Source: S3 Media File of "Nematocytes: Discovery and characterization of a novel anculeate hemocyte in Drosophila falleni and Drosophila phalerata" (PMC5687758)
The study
The authors survey larval hemolymph of mushroom-feeding flies, mainly Drosophila falleni and D. phalerata. They sort hemocytes into plasmatocytes (small, round, phagocytic), type-I nematocytes (large nucleus filling most of the cell body, long projections) and type-II nematocytes (narrow spindles from a central bulge, classified by having no detectable DNA).

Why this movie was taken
It is part of the live imaging of nematocytes. Hemolymph cells sit in PBS on a poly-L-lysine coverslip; no drug treatment is mentioned. The species is not stated. Single DIC (transmitted light) panel, 60x objective, no fluorescent marker, so DNA is not shown. One image every 2 min, about 17 distinct images; no clock or scale bar is visible in the frames supplied. A white arrowhead is drawn on the frames, probably marking a region of interest. Individual cells are not labelled by type.

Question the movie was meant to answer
Do nematocytes change shape or position over time, and how do they behave relative to other cells?

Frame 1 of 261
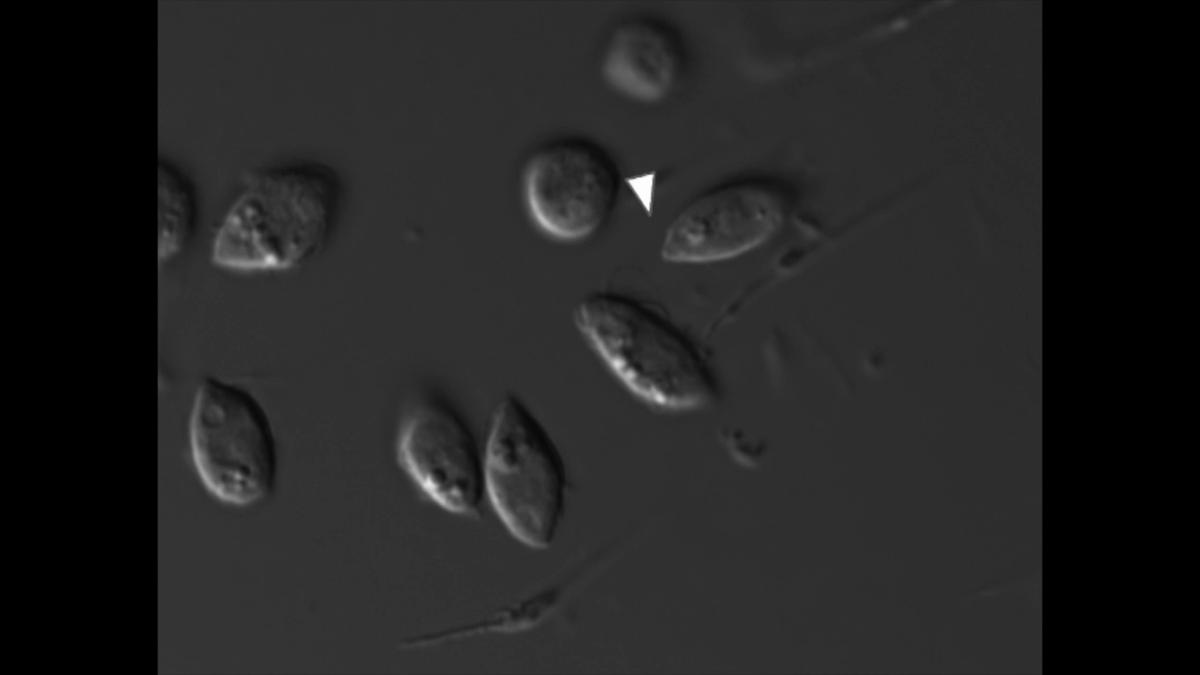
Larval hemolymph of a mushroom-feeding fly carries free blood cells that patrol the body cavity. In *Drosophila* generally, plasmatocytes engulf microbes and debris, and hemocytes attach to wounds or parasites by remodelling actin and adhesion. Nematocytes are drawn out into threads, and what those threads do is unclear. Here the cells sit in PBS on poly-L-lysine, which holds them by charge, so the movie asks whether nematocytes still bend, extend or travel, and whether they engage their neighbours.

At the start most cell bodies are intact and separate. One smooth round cell beside the arrowhead fits a plasmatocyte. Several lemon-shaped cells taper to one or two points and hold granules or vacuoles; they may be plasmatocytes polarising on the coating or another hemocyte class, since shape alone cannot settle it. The slender spindles with a central swelling, one below the paired cells and one running past the pointed cell near the arrowhead, resemble type-II nematocytes, though DIC cannot show whether they lack DNA. The latter lies close to the two nearest pointed cells, but contact is uncertain. Very fine looped filaments also edge the granular cell beneath the arrowhead, perhaps its own protrusions or a thin nematocyte thread. A single frame cannot show whether any of this is moving.

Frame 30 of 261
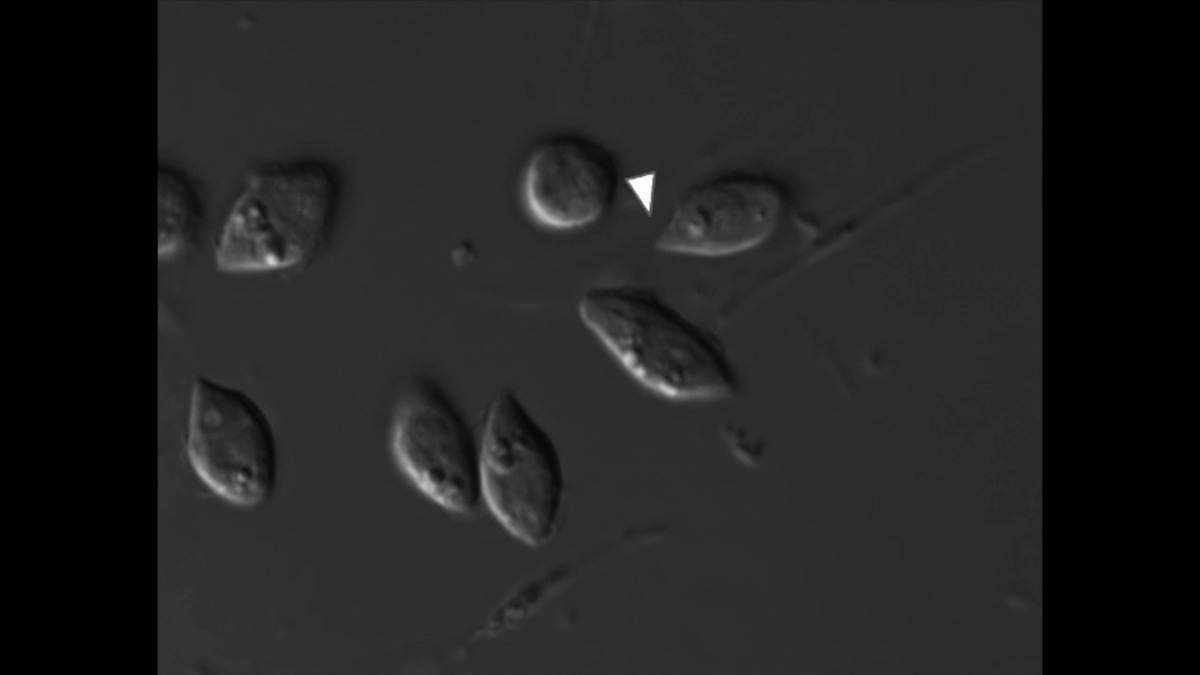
The slender spindles are the most mobile cells here, while the cell bodies around them stay largely anchored. In two minutes, the spindle below the paired cells has flexed rather than turned as a rigid rod: its swelling has stayed near the same place, its lower arm has swung to a much steeper angle, by roughly 25 degrees, and its upper arm has flattened and curved. It is probably held only loosely. Active bending by its cytoskeleton and passive drift in the fluid would both fit; in Zaprionus indianus, nematocyte projections hold dense actin along their full length [PMC4479215]. The thread beside the pointed cell now looks straighter and reaches farther out, and its swelling is slimmer and lies about half a round-cell diameter farther along. Lengthwise sliding fits best, though rotation or a change of focal plane could contribute.

The granular cell has drawn its far end into a sharper point, and the vacuolated cell by the arrowhead has sharpened its near tip, consistent with modest actin-driven reshaping. The fine loops on the granular cell are gone from view, and a faint line now leads away from its opposite end; whether these are one thread is unclear. The out-of-focus cell above the round one has left, probably never attached. The round cell stays smooth and in place.

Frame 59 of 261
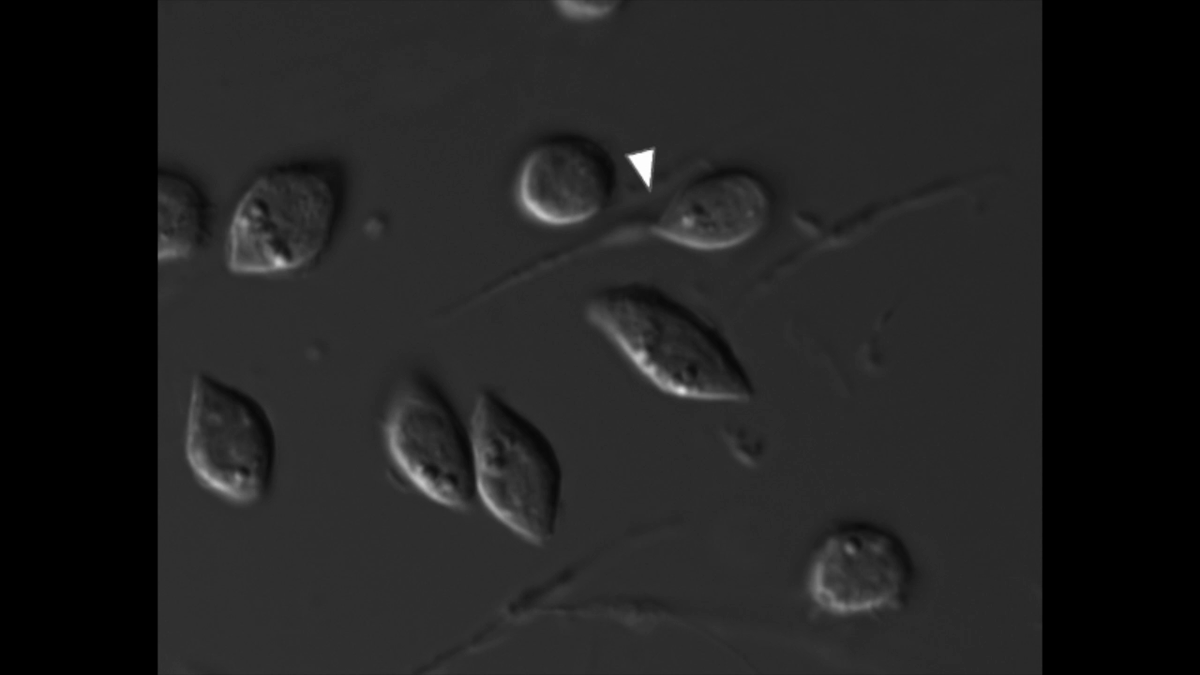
Slender threads are now meeting other cells, and more hemocytes are settling from the fluid. At the arrowhead a long thread with a slight swelling, like a type-II nematocyte, meets the vacuolated cell's pointed tip, and a fainter line already skirts that cell's flank beyond the tip. If the two are one strand, it passes over or under the cell and is more likely a separate nematocyte than a protrusion, but DIC cannot show whether the membranes are continuous. It could have drifted in and stuck, settled into focus from just above, or be the faint line seen earlier at the granular cell, now gone there, swung across. The vacuolated cell has meanwhile rounded its far end into a teardrop, which need not be a response to the thread.

Below the paired cells, the spindle has straightened and its swelling looks slimmer, while a second thread now meets or crosses it to form a Y; branching cannot be excluded. The thread beyond the vacuolated cell has bent and shifted away from the granular cell. A newly arrived round cell bears short spikes, probably filopodia, whereas the smooth round cell remains unchanged.

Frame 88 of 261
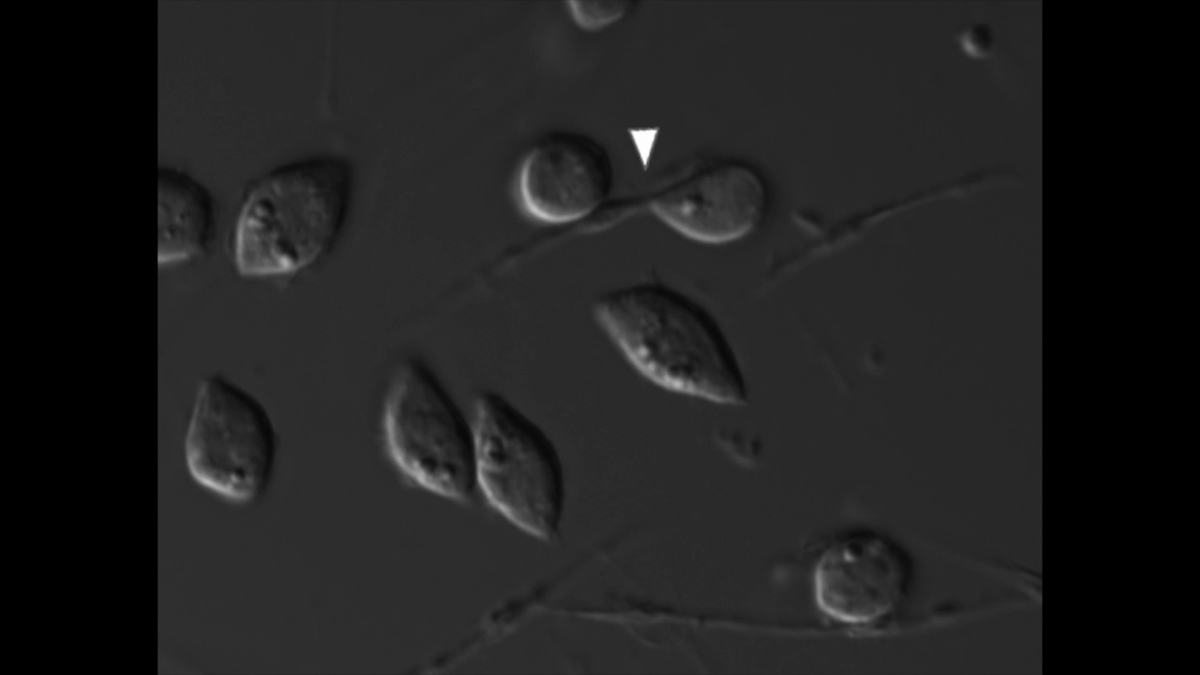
The thread at the arrowhead now lies along two cells, which favours a separate nematocyte over a protrusion of the vacuolated cell. It has shifted toward the smooth round cell and touches or underlies its edge. Its swelling has moved back from the vacuolated cell's tip to beside the round cell, and its far end appears to continue past that tip along the cell's flank. The nematocyte probably slid lengthwise while weakly adherent, though redistribution of its contents could also move the bulge. DIC cannot separate true adhesion from overlap.

The round cell shows no clear response. The vacuolated cell is rounder with fewer granules in focus, and the granular cell is broader with fine spikes on its upper edge, so actin remodelling probably continues with or without a thread.

Below, the side arm of the Y now reaches beneath the recently settled round cell, and more threads have appeared beyond it. Elongation, sliding or arrival of another nematocyte would fit. That round cell has lost most of its visible spikes.

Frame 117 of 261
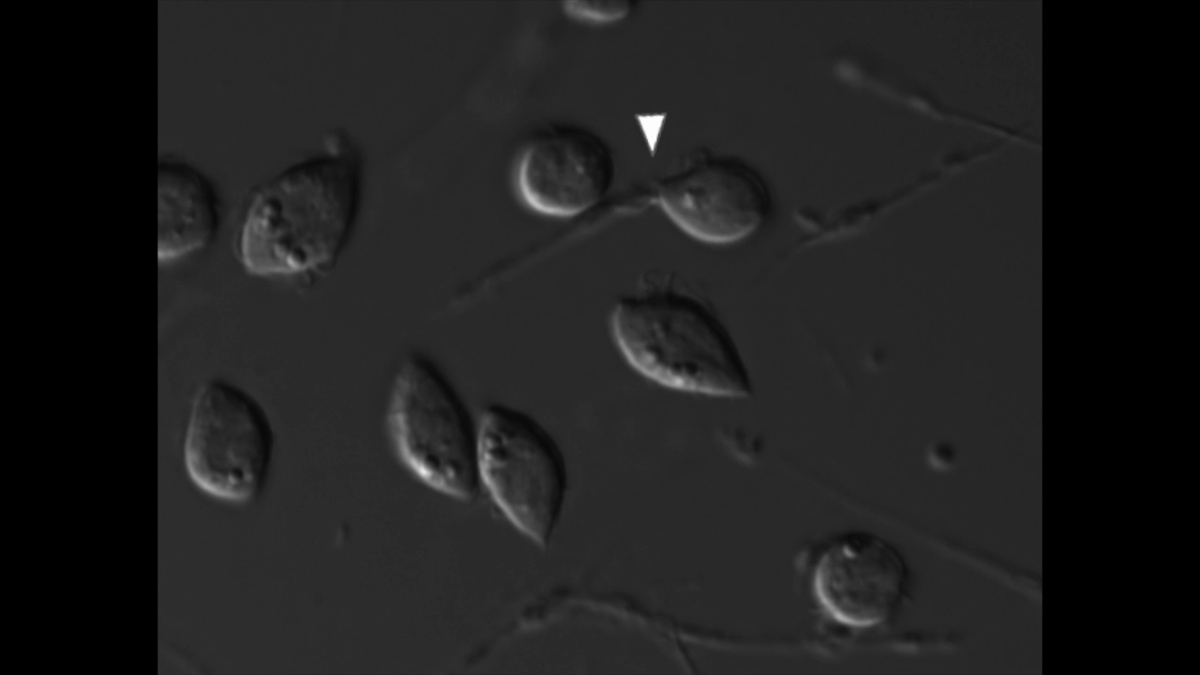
The nematocyte threads keep bending and changing partners, while the cell bodies stay anchored and remodel only their edges. Below the paired cells, the spindle's free upper arm is gone from its earlier path, and its swelling now sits on a continuous arch with the former side arm. The arm probably folded over or left focus; the earlier Y therefore looks more like overlapping threads than a fixed branch. The arch has sagged a little below the settled round cell, but a beaded bridge still spans the gap between them. That suggests the two had stuck together rather than merely overlapped, though the beads could also be a swelling of the thread or separate material.

The arrowhead thread remains beside both cells, but its stretch along the vacuolated cell's flank is no longer clear. Beyond that cell, the thread meets a newly visible one with a bulbous end; arrival by drift is likely.

The granular cell has blunted one end and regrown looped filaments, supporting its own protrusions over a nematocyte thread. Fine protrusions also appear on a distant cell touching no visible thread, so thread contact seems unnecessary for them.

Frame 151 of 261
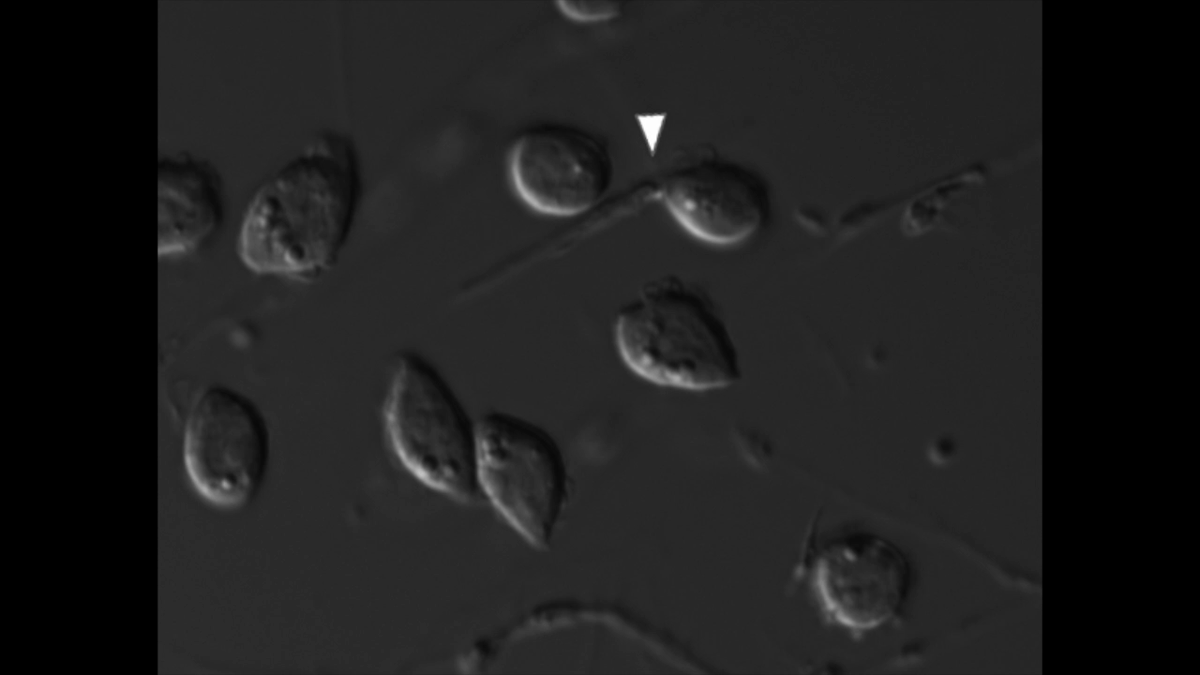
The anchored hemocytes are now remodelling their surfaces more vigorously, while the nematocyte threads keep bending and folding. The granular cell has pulled back its sharp tip, so that it is only about 1.2 times longer than wide compared with 1.6 times two minutes ago, and its looped filaments have given way to a crowded, ruffled edge, as expected if actin is driving both retraction and protrusion. It covers no more of the coating than before, so it is rounding up rather than spreading. The later-settled round cell again bears short spikes plus a longer spine at its side, which could be its own or a thread caught there. Ruffles also show on cells with no clear thread contact, so nematocytes are not needed to explain them; handling or the coating may be enough, and a focus shift may exaggerate them.

The arrowhead thread has straightened and still runs past the first round cell to the vacuolated cell's tip, suggesting that this association is more lasting than the others. That round cell has become slightly oval, its first visible change.

Beyond the vacuolated cell, the bulb-ended thread has gone and its partner now carries a granular loop, perhaps a fold or the two entangled. The lower arch has bent more steeply, and its side arm has pulled well clear of the settled round cell: the beaded bridge is gone, leaving short spikes on that edge.

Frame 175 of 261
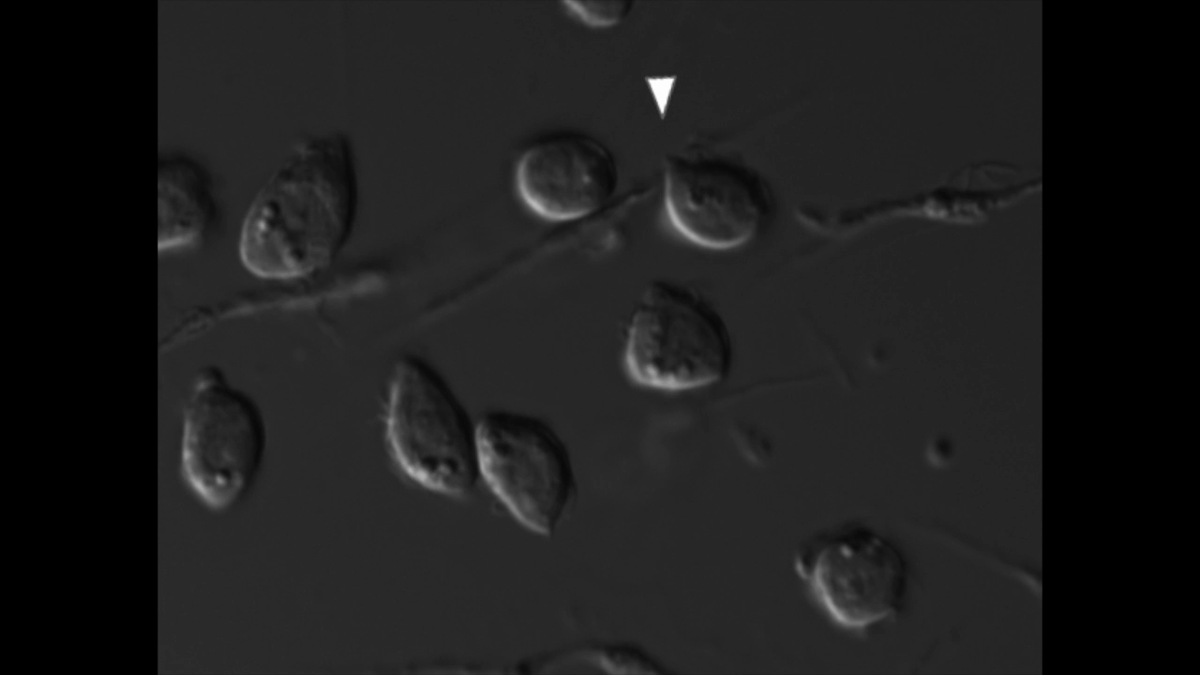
The nematocyte at the arrowhead keeps its place along the round cell and probably still passes the vacuolated cell. It fades just short of that cell, without the earlier bent, bright junction, but a faint line continues on the far side in the same direction. The stretch between is probably hidden by the cell or out of focus, which favours a separate strand over a protrusion of the vacuolated cell. The thread has kept almost the same path for about four minutes. It is also slimmer and visible farther back; elongation by its cytoskeleton would fit, as would sliding or a flatter lie in focus. The vacuolated cell's corner has shifted and sharpened, so its own edge is remodelling beside the thread.

Another nematocyte-like thread with a blunt end has appeared beneath the large cell beyond the round one, probably by drift. The looped thread past the vacuolated cell has straightened around a granular swelling, so much of its folding was reversible. The granular cell has retracted its remaining point, and a thin straight line now extends from near that edge; it could be a fibre left by the retreating cell or another fine thread. One paired cell has grown fine spikes, and two other cells bear knobs resembling blebs, all consistent with continuing cortical remodelling.

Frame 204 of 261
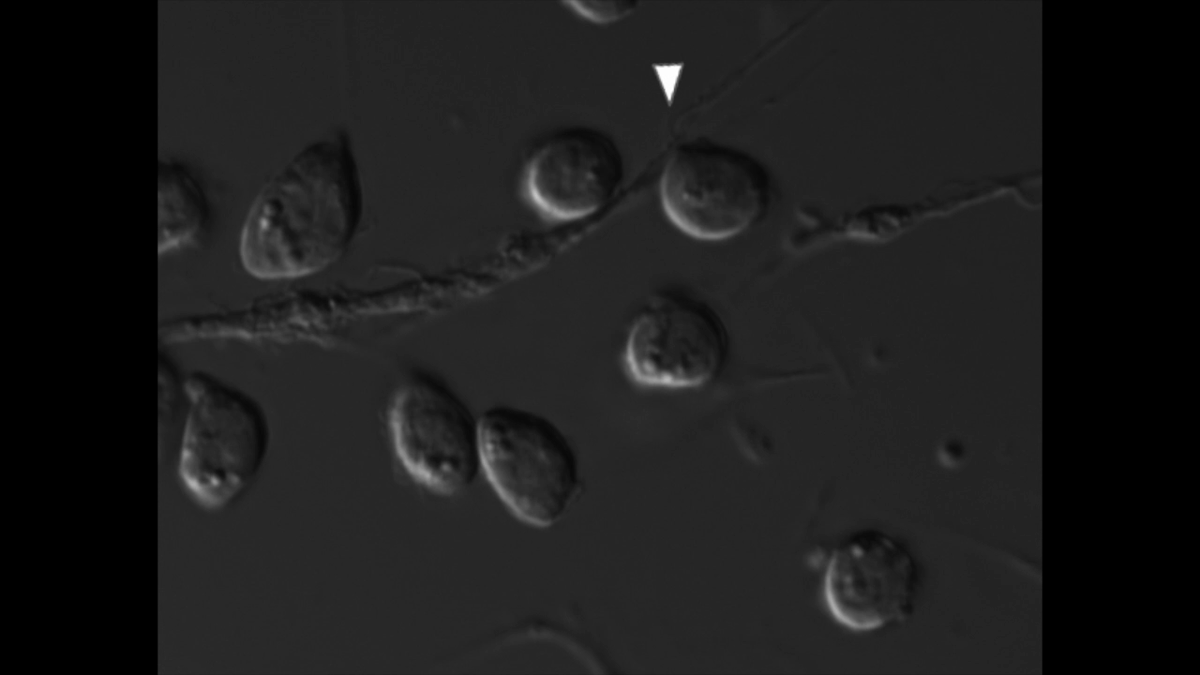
A second nematocyte has probably slid along the arrowhead thread, so that the two now form one rough cable. In two minutes, the rough material has reached nearly two round-cell diameters beyond the earlier position of the blunt end beneath the large cell, and it now runs up to the round cell. The original straight thread still seems to be there: its faint, smooth tail emerges from the side of the cable on the same line it held before. That favours two strands lying side by side over one cell that thickened. Such an advance is probably too fast for growth alone, but sliding, drift onto the thread, or a folded cell unfurling along it would all fit. Another nematocyte settling into focus could add to the bulk, and DIC cannot show adhesion or fusion.

At its far end the cable narrows, touches or overlaps the vacuolated cell's corner, and continues beyond as two fine, diverging threads.

The thread past the vacuolated cell has moved its granular swelling toward a now forked end, suggesting contents or folded membrane can shift along it. Meanwhile the granular, vacuolated and paired cells have become rounder, with fewer points and spikes, as expected if their protrusions retract. The cell bodies barely move, so the nematocytes do most of the rearranging.

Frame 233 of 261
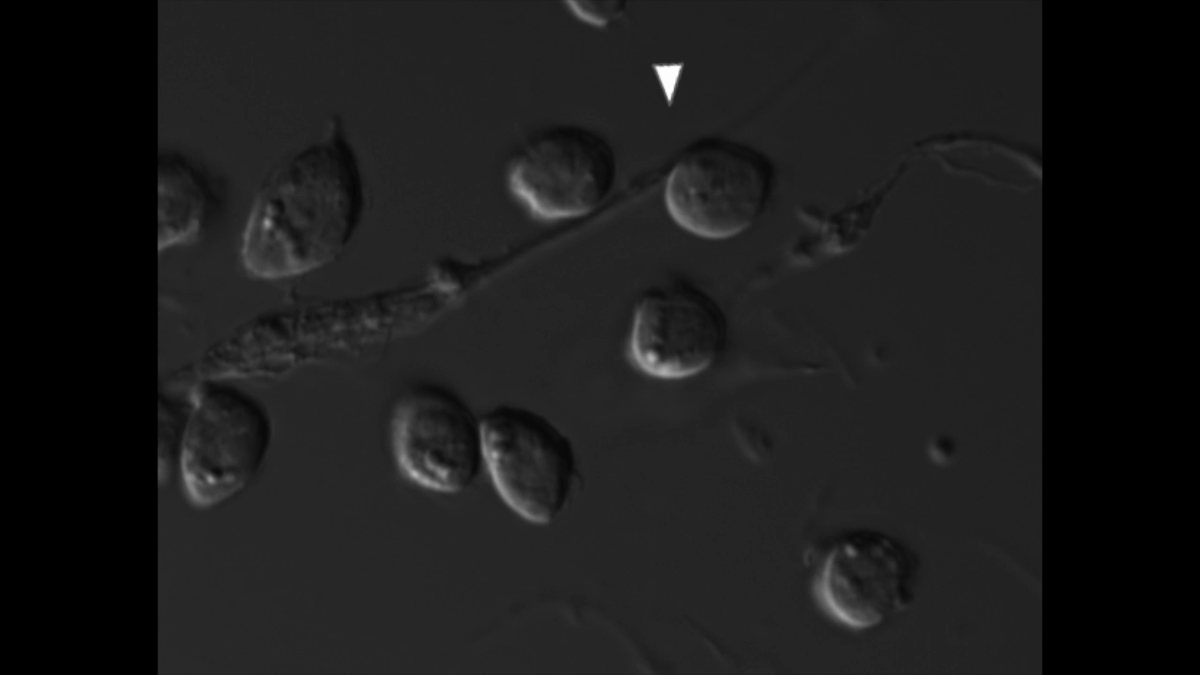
The thick cable has redistributed its bulk within two minutes. The granular material that ran up to the round cell now lies in a broad, ruffled section ending in a knob about one round-cell diameter farther back, and only a smooth, nearly straight strand passes the round and vacuolated cells. That strand lies almost exactly where the arrowhead thread lay before the rough material arrived, so the likeliest reading is that one nematocyte slid or contracted back along another that stayed in place. A single nematocyte drawing its contents or folded membrane backward cannot be excluded. The straight strand may be under tension, but its continued path past both cells does not prove adhesion.

The cable's broad end has swung down to touch or overlap the tip of the cell below it. Beyond the vacuolated cell, the forked thread has bent sharply and bunched its swelling into a wedge at its end, while its other part has opened into a loop.

The round cell's edge has become scalloped, the large cell has extended a narrow tip, and one paired cell has pulled in its point and rounded up, so cortical remodelling continues without much travel.

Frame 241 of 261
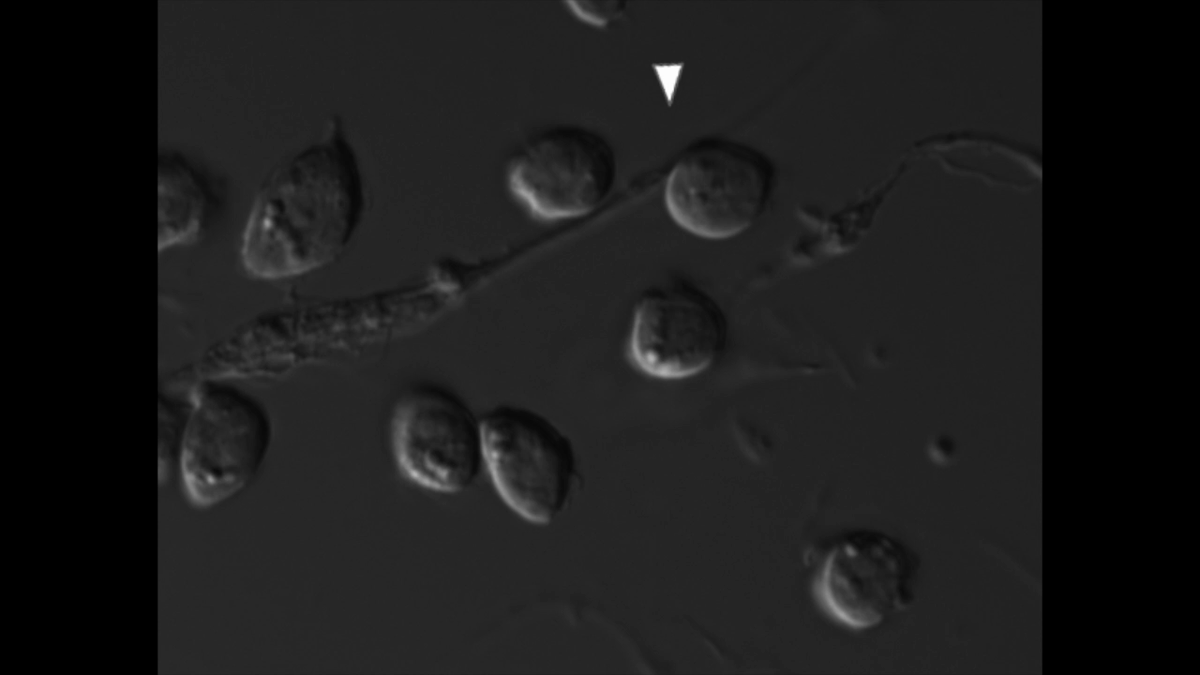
Neither the nematocytes nor the anchored hemocytes show any change here: the cable's ruffled section and knob, the straight strand past the round and vacuolated cells, the bent thread with its wedge-shaped end, and even the finest cell spikes all match the last note. The movie holds nine distinct images, each shown for 29 frames, so this is the same time point, 16 minutes after the first. It therefore does not show that the nematocytes have stopped moving, that the strand is held under steady tension, or that its contacts with the two cells are stable. Whether the cable's bulk belonged to a second nematocyte that slid along the strand or to one cell changing shape cannot be tested any further here.

